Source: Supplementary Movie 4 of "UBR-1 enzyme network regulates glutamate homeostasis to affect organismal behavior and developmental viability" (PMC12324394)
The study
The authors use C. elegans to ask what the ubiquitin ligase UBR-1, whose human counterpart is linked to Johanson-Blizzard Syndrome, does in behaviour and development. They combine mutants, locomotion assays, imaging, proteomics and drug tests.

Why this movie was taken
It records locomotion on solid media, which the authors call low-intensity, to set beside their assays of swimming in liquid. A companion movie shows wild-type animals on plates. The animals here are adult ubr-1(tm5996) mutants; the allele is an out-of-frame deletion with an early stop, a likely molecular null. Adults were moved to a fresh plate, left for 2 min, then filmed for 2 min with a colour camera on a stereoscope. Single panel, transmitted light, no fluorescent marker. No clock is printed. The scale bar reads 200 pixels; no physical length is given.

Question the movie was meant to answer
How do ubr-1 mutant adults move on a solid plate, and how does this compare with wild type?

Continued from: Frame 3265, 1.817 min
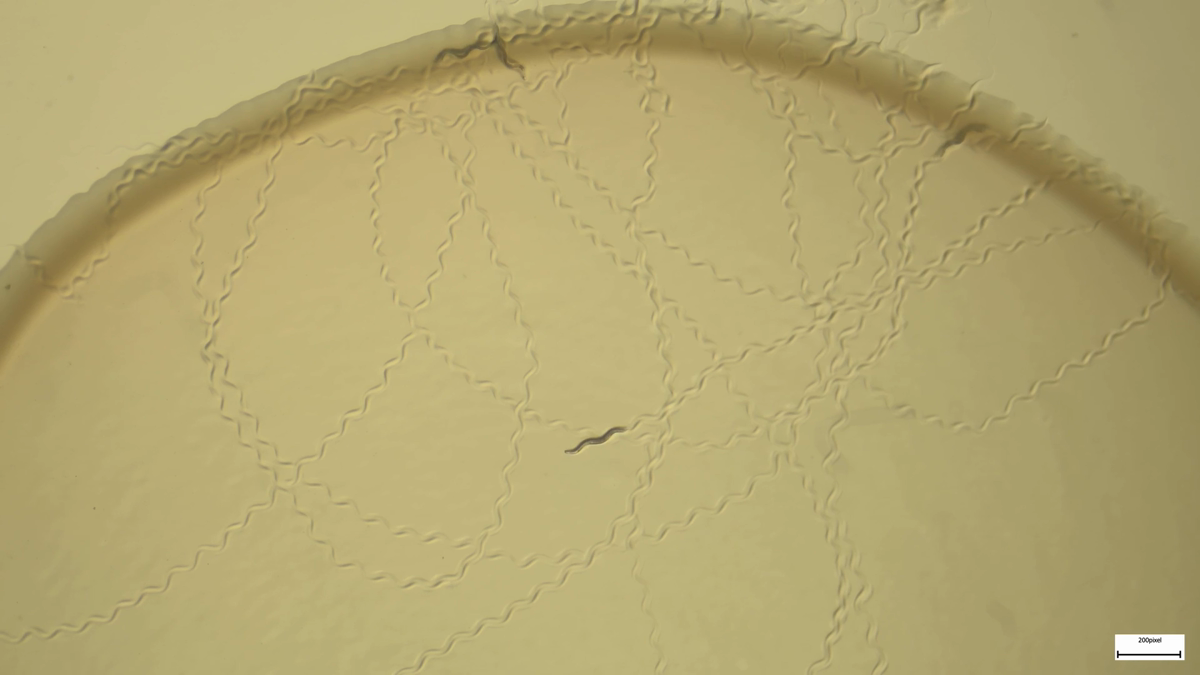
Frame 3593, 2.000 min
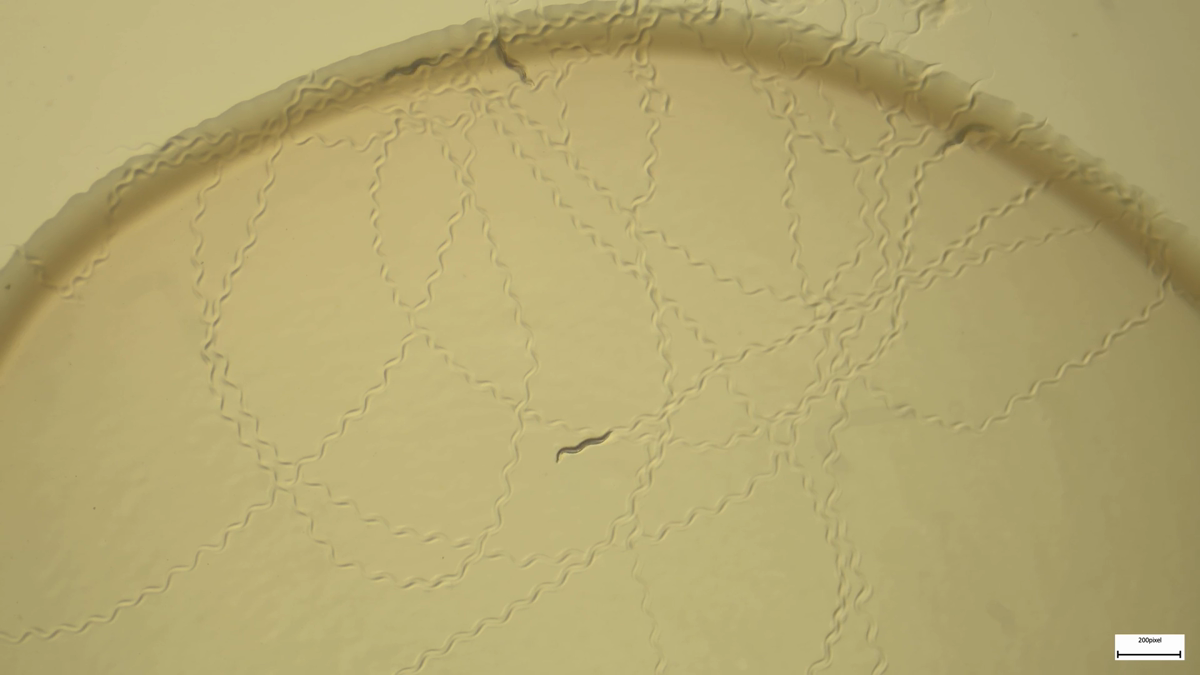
Drive differs between individuals again: the slow mutant nearly halts while the outer-rim adult quickens. The slow adult gains only about a fifth of a body length in 11 s, mostly in the first 4 s. It then holds its shallow bends until its front hooks aside near the end, perhaps the start of another restart led by the head and neck. A tiny backward shift during the pause is too small to call a reversal.

The outer-rim adult clears its neighbour and travels along the ridge for about two-thirds of a body length, roughly 0.065 body lengths per second. This is faster than its earlier creep but still less than half the pace of the two travellers. The thick rim may load its body more, or its drive may simply be lower. The neighbour and the upper adult barely move.

Across the film, ubr-1 mutants can generate coordinated forward crawling, with drive that varies between animals and over time. Behavioural state on food remains a likely cause. The single short reversal at the rim came after contact and was too poorly resolved to show whether bending was weak, and any forward deficit needs the wild-type movie.

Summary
In a crawling *C. elegans*, head and neck motor neurons probably start each bend. Alternating contraction of dorsal and ventral muscle passes it tailward, and the agar groove resists sideways slip, turning the wave into thrust. Two ubr-1 adults left the rim in the first 0.3 min, then mostly travelled at about 0.14 body lengths per second. Their fronts swung once every 2.5–3.5 s. Bends passed tailward at about the speed the body advanced, so slip was low. Both had reversible dips with a lengthened bend cycle: the follower nearly stopped around 0.92 min and recovered by 1.02, while the leader slowed around 1.17 and recovered by 1.31. The leader left the field by about 1.4 min and the follower by 1.6.

A slower adult crept from the start, sped up near 0.94 min, stopped by 1.10, restarted from its front by 1.31, then fluctuated until nearly halting by 2.00. Another adult stayed at the inner rim, and a sixth slowly crossed the ridge. One outer-rim adult crawled slowly along the ridge, met that neighbour, backed up about a fifth of a body length (1.15–1.24 min), then passed it going forward. Drive thus varied between and within animals.

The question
The movie partly answers it. These ubr-1 mutants can crawl forward on agar with coordinated, alternating bends, but not all do so quickly or steadily. The frames at 0.459, 0.802 and 1.105 min show two adults progressing in S-shaped postures, and the new trails at 2.000 min record their routes. This film has no control. In the companion wild-type film, taking both as 2 min, three travellers moved at about 0.15–0.19 body lengths per second with cycles of 2.1–2.9 s, and another crept near 0.04. The two strains therefore use the same gait, with mutant travellers at or just below the low end of wild type and slow animals in both. With six mutants, two of them travellers, this shows no obvious forward defect but cannot exclude a small one. Earlier work likewise found forward bending only mildly affected or unchanged in *ubr-1(hp684)* [PMC5931689]. Reversal quality remains untested: the one reversal was short and poorly resolved.

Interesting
First, individuals slow and recover at different times (0.92–1.31 min), with the bend cycle lengthening as speed falls. This could be ordinary switching between roaming and dwelling on food, or unstable drive caused by the mutation. I am confident of the changes, not the cause. Longer tracking of wild type, mutants and rescued animals, on and off food, would separate these.

Second, the two travellers never reverse in over a minute, and the only clear reversal follows contact with another animal (1.15–1.24 min). Other work found fewer reversal initiations, longer reversals and weaker reversal bending in *ubr-1* mutants under aversive conditions [PMC5931689]. The sample here is too small to match that, and undisturbed forward runs could explain it. Confidence is high for the event, low for its trigger. Counting spontaneous and touch-evoked reversals at higher magnification, with AVA calcium imaging, would test it.

Third, the paused adult restarts from its front (1.15–1.25 min), while its rear stays still at first. Head and neck circuits may rebuild the wave, with stretch feedback carrying it tailward. Confidence is moderate for the order, low for the mechanism. Higher-magnification curvature tracking with motor neuron calcium imaging, then local optogenetic silencing, would test it.

